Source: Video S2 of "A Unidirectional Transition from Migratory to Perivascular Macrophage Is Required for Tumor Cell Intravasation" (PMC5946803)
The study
The authors use the MMTV-PyMT mouse, which develops mammary tumours, and combine cell labelling, macrophage depletion and intravital imaging to study tumour macrophages, where they are located and how they behave over time.

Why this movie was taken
It is part of the description of myeloid cell behaviour in living tumours. A surgically exposed tumour in an anaesthetised MacGreen-PyMT mouse is imaged by multiphoton microscopy. Green: EGFP in Csf1r-expressing myeloid cells, including macrophages. Light blue: fluorescent tumour cells. Red: blood vessels, filled with injected 2 MDa Texas Red dextran. Dark blue: collagen fibres. Coloured dots and lines drawn on the image are tracks of individual cells, one colour per path; they are overlays, not fluorescence, and some share colours with the markers. Single panel, 512 by 512 pixels, 30 frames. No clock or scale bar is visible in the frames supplied; frame interval and scale are not given in the available text. The file was matched to Video S2 by its track overlays and file order.

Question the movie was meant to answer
How do Csf1r-EGFP cells behave in the tumour, and does their movement depend on their position relative to blood vessels?

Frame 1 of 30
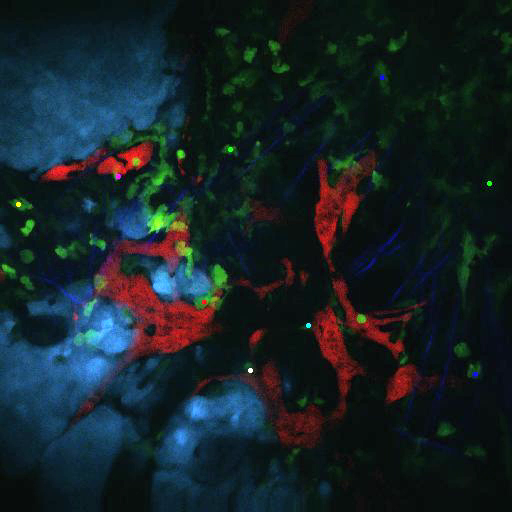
This mammary tumour is a mixed tissue in which carcinoma cells, blood vessels, collagen-rich stroma and myeloid cells share space. In other work on such tumours, blood monocytes leave the vessels and mature into macrophages under CSF1 and local chemokines; some settle against the vessel wall, where they can promote vessel growth and tumour cell escape. Csf1r-EGFP marks this lineage broadly, monocytes and some neutrophils included, so the reporter alone does not prove a cell is a macrophage. The experiment asks whether these cells travel or stay put, and whether vessel proximity decides which.

At the start, carcinoma cells form large, dense nests with few EGFP cells inside, while myeloid cells populate the stroma between and beside them. Many stromal myeloid cells are small and compact, a shape that would suit migration, and others are irregular or elongated. The brightest cluster lies along vessels bordering tumour cells. Where EGFP overlaps dextran, a cell could be hugging the wall, inside the lumen or lying above it. The vessels are wide and irregular, as is typical of tumours; their dextran remains largely confined, and dark specks within it are probably unlabelled blood cells, suggesting perfusion. Tracks are only starting points, so motility cannot yet be judged.

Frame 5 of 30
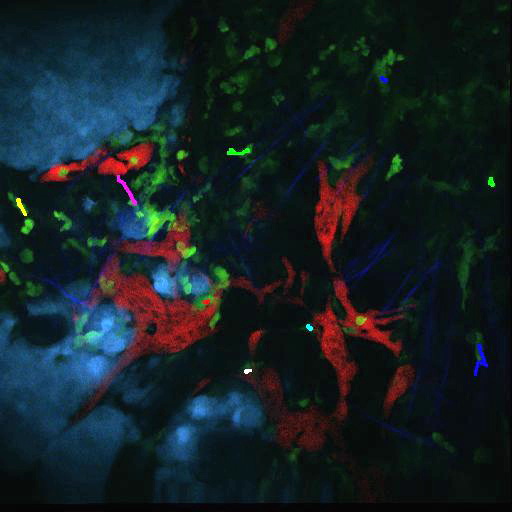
Myeloid cells have split into movers and stayers within the same tissue. In the stroma, one tracked cell makes a clear, fairly direct run of about two cell diameters, while two others travel with sidesteps or reversals, suggesting local search rather than steady chemotaxis. The cell in the gap between the nests stretches forward by less than its own length and pulls back, as if probing before committing. Untracked neighbours stretch and hook, as expected of amoeboid cells whose actin cortex is remodelling. The tracked cells at the edges of the central vessels barely move, perhaps held by adhesion or local CSF1 and chemokines.

The rule is not strict: the runner begins beside a vessel and heads for the bright cluster next to the tumour cells, an untracked cell lengthens along the large vessel's margin, and two stromal cells far from vessels also stay put.

Changing dark streaks in the dextran support perfusion, but one dark spot stays fixed, so it is more likely an arrested cell or tissue pillar than flowing blood. An EGFP cell newly overlapping the upper vessel could be an arrested monocyte, or one brought into view by a focus shift.

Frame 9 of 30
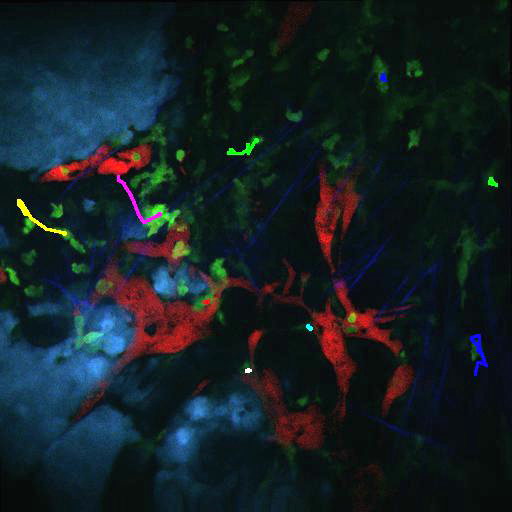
Stromal myeloid cells keep travelling, but in bursts: the tracked cell in the gap between tumour nests edges forward, then takes long strides and stretches out, as a polarised cell with a dominant leading protrusion would. The runner that began beside the upper vessel reaches the bright cluster, turns sharply and slows within it. Contact or local cues there, perhaps CSF1 or chemokines, may be retaining it. An untracked cell in the open stroma also migrates steadily, while the zigzagging stromal cell doubles back, so directions remain individual rather than shared.

The tracked cells beside the central vessels still hardly move, yet wall-associated cells are not inert. One at the small central vessel shifts to overlap it more, and the elongated cell on the large vessel's margin becomes compact, suggesting remodelling while anchored. The EGFP cells overlapping the upper vessel hold position, which makes a brief focus shift less likely there; they could be adherent inside the lumen or attached outside.

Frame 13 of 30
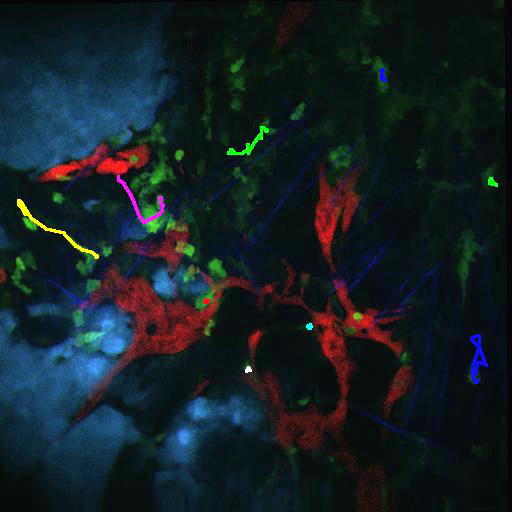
Motility near vessels now looks more varied than the tracked cells alone suggest: the tracked cells beside the central vessels remain almost fixed, but untracked neighbours shift locally. At the large vessel's upper margin, an EGFP cell that overlapped the dextran slides outward by nearly a cell diameter until it lies beside it. The cell at the small central vessel also moves outward and now protrudes past the edge, reversing its earlier shift. Both could be leaving the blood, but crawling over the vessel's outer face would look the same. Another cell creeps along the large vessel's opposite margin and lengthens, as adhesion-guided perivascular crawling would predict.

Away from the walls, the cell between tumour nests keeps its heading toward the large vessel, but its steps shorten to less than half. The zigzagging stromal cell crawls two to three cell diameters back along its own route and ends almost where it began, so it moves freely yet covers only a small territory. The runner in the bright cluster curves back slowly, supporting local retention. Several distant cells fade as deeper vessel segments brighten, probably a focal drift rather than cell departure.

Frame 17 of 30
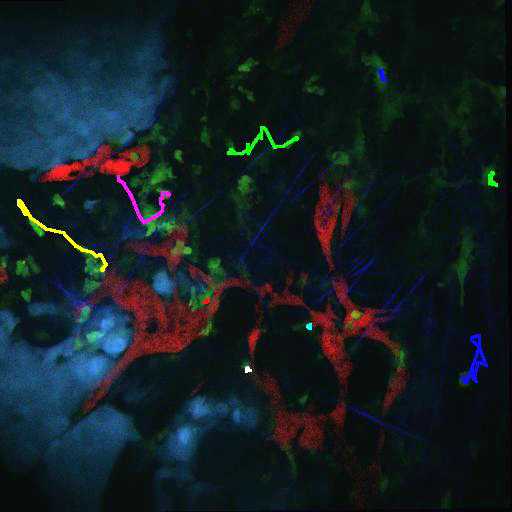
A motile myeloid cell now changes course at a vessel. The long-running cell between the tumour nests arrives beside the large vessel, where other EGFP cells already gather, and turns sharply. Its steps had already shortened on the approach and do not shorten further, so contact with the wall did not trigger the slowing. A graded local cue, denser matrix or crowding could slow it beforehand, but an ordinary pause would look the same this early.

A clearer approach occurs among the tumour cells beside this vessel: an untracked compact EGFP cell stretches into a thin shape, sends forked protrusions ahead and draws up against the stationary tracked cell at the wall. It probably squeezes through a narrow gap by actin-driven crawling, so stable perivascular cells share their site with mobile arrivals.

The tracked wall cells still hold their places, while a cell on the branching vessel lengthens along its margin. A tracked cell in open stroma reverses, then strides onward, keeping its exploratory pattern. The runner in the bright cluster only curls locally, strengthening the case for retention.

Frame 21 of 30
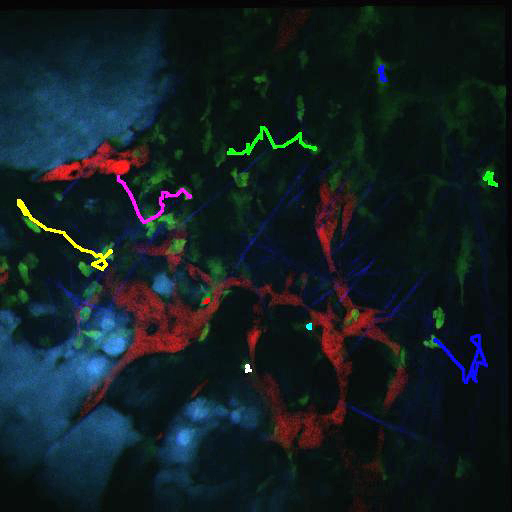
Stromal myeloid cells can switch from local search to directed runs, and the switch looks reversible. The zigzagging cell far from the vessels leaves its small territory and makes a nearly straight run toward the branching vessel. A second EGFP cell appears beside its path, probably crawling in from another depth. A shared chemokine cue could draw both, but a persistent phase of random migration would look the same, and the runner is still short of the wall.

The runner in the bright cluster now moves out into the adjacent stroma, so my case for retention there was too strong: the cluster delayed it at most. The cell that reached the large vessel did not stop either; it loops tightly, crosses its own path and remains nearby, more like confined searching than firm arrest.

The tracked cells on the central vessels still scarcely move, consistent with stable anchorage. Yet a tracked cell in distant stroma only jitters in place too, so vessel contact is not required for staying put.

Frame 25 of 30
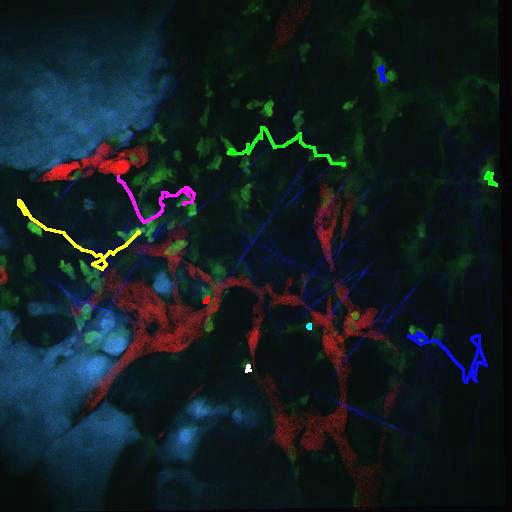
Contact with the large vessel's surroundings only delays a motile myeloid cell. The cell that looped there, which I read as confined searching, breaks away and makes a nearly straight run of lengthening steps to the bright cluster by the small vessel. The loop was probably a reorientation phase between persistent bouts, though a cue from the cluster could also have drawn it.

The former zigzagging runner shows the reverse: it nears the branching vessel, then turns back more than a cell diameter, touches the second EGFP cell that has crawled up behind it, and moves partway forward again, still short of the wall. Cell contact, a matrix barrier or an ordinary pause could explain the turn. Another stromal cell advances steadily past the tip of a vessel without stopping, while the runner that left the cluster hooks back toward it.

At that vessel tip, an untracked EGFP cell lying in the tissue of the fork slides onto the vessel until its signal overlies the dextran. Because it arrives from outside, crawling over the outer wall is the simplest reading, though entry into the lumen would look alike.

Tracked wall cells still stay put; a neighbour on the large vessel's margin rounds up in place, and the small vessel's cell changes shape without leaving. Proximity thus does not immobilise every cell; stable attachment or a resident state may matter more.

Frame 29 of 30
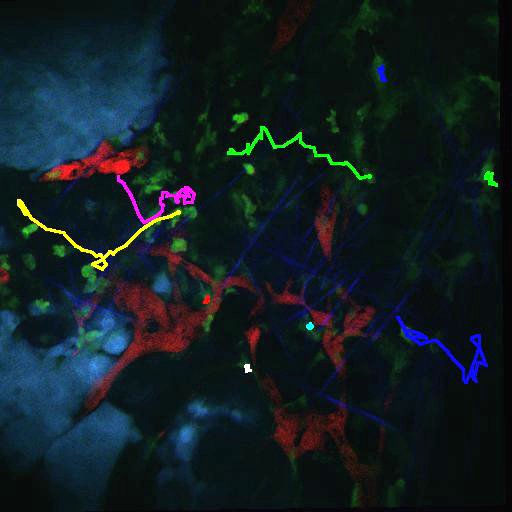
Pausing and reversal alternate in these myeloid cells. The former zigzagging stromal cell advances again to within about two cell diameters of the branching vessel, then turns back more than a cell diameter and returns toward its jitter zone. Two turns short of the same wall make a local barrier or cue more plausible than before, but confined search would give the same path. The cell that left the large vessel crosses the bright cluster with regular steps and approaches the runner there, which circles tightly. A shared local cue could explain their convergence, but two tracks cannot show it.

On the vessel whose tip lies in the stroma, the EGFP cell that slid on from the surrounding tissue now glides down the vessel's length, about two cell diameters in four frames. That is far too gradual for free transport in fast flow. Its entry from the tissue side favours movement along the outer wall, although blood monocytes are known to crawl inside vessels as well (PMC8485030).

The branching vessel carries another change: a rounded EGFP cell overlapping its dextran, which had kept close to one spot for many frames, slides about a cell diameter along it, dims and is gone. It could have detached, entered flow or left the plane, since that vessel's outer limb fades too.

The tracked wall cells remain fixed, while the small vessel's cell rounds up and overlaps the dextran less. Vessel association therefore includes both anchored and motile states, with the tracked perivascular cells the most consistently sedentary group.

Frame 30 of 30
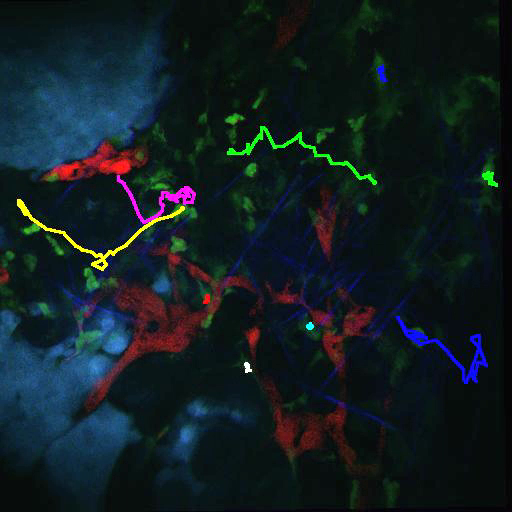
The system ends with the same division it has shown throughout: myeloid cells in the stroma keep crawling while the tracked cells against the central vessels hold their places. In this single interval, the cell that came from the large vessel takes a short step closer to the circling runner, and the steady stromal migrant past the vessel tip advances again. The former zigzagging cell retreats farther from the branching vessel, back into its jitter zone. Two untracked cells between the tumour nests stretch out, probably polarising for another bout. Several EGFP cells appear or reshape together in the upper stroma, so a small focus change may contribute there.

The faint cell on the stromal vessel no longer glides down it; an EGFP signal now lies at the margin, about a cell diameter away. If it is the same cell, crawling around the outer wall fits best, since it also came from the tissue side, though exit from the blood remains possible.

Vessel position therefore correlates with sedentary behaviour without dictating it. Only three tracked wall cells support that, and the movie cannot distinguish adhesion, local signals or a mature perivascular macrophage state as the cause.

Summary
In this mammary tumour, Csf1r-EGFP myeloid cells share stroma with collagen, carcinoma nests and wide, irregular vessels, and they divide into crawlers and sedentary cells. No clock is given, so times are frame numbers. By frames 5-9, some stromal cells ran or zigzagged, while the three tracked cells beside the central vessels hardly moved; each stayed within about one cell diameter to frame 30. Two tracked cells in distant stroma also stayed local.

The crawlers alternated search with directed bouts, as expected of actin-driven amoeboid migration. One crossed the gap between nests, slowed before reaching the large vessel, looped beside it (frames 17-21), then ran to the bright cluster (23-29). Another left a vessel margin by frame 5 and later circled near that cluster. The zigzagging cell shuttled within a small territory to frame 17, ran toward the branching vessel (18-23), turned back at 24, advanced to 27 and turned back again by 28. Untracked vessel-associated cells changed shape or shifted: one slid from the tissue onto the stromal vessel and along it (21-29), and one on the branching vessel kept near one spot to frame 25, then slid along it and was lost by 29. Adhesion and local CSF1 or chemokines probably shape these states, but the movie does not measure them.

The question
Partly. Csf1r-EGFP cells include runners, local searchers and sedentary cells. Vessel position correlates with low motility: all three tracked cells beside the central vessels stay within tiny territories, while four others make long paths (frames 9, 17, 25 and 30). The rule is not strict. One runner starts at a vessel margin (frames 1-9), another reaches the large vessel and leaves (16-25), untracked cells move on vessels, and two distant cells remain local. Nine tracks, perhaps chosen for illustration, cannot establish the rule. Several vessel and tumour regions fade strongly while the upper nest stays nearly as bright and deeper vessel segments brighten, so focus drift, with only a single optical view, limits judgement of true distance to the wall. Nothing here tests whether vessel contact causes immobility.

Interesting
1. Two runners end about a cell diameter apart beside the bright cluster (frames 25-30). A local chemokine source could draw or hold them, but chance is equally possible. Low confidence. Compare many tracks with randomised paths, then block CSF1R or CXCR4 acutely.

2. A dark spot stays fixed in the large vessel's dextran from frame 1 to 30. It could be a tissue pillar of the kind seen when vessels split, or an arrested cell. I am confident that it persists, not of its identity. Stain endothelium, nuclei and collagen in three dimensions.

3. The large upper carcinoma nest stays nearly free of EGFP cells while myeloid cells gather and crawl at its border. Dense cell packing or basement membrane may exclude them, or signals may favour stroma. Moderate confidence for this plane; depth-dependent signal loss could hide cells. Map EGFP cells against laminin and E-cadherin in cleared tissue, then image after local matrix digestion.

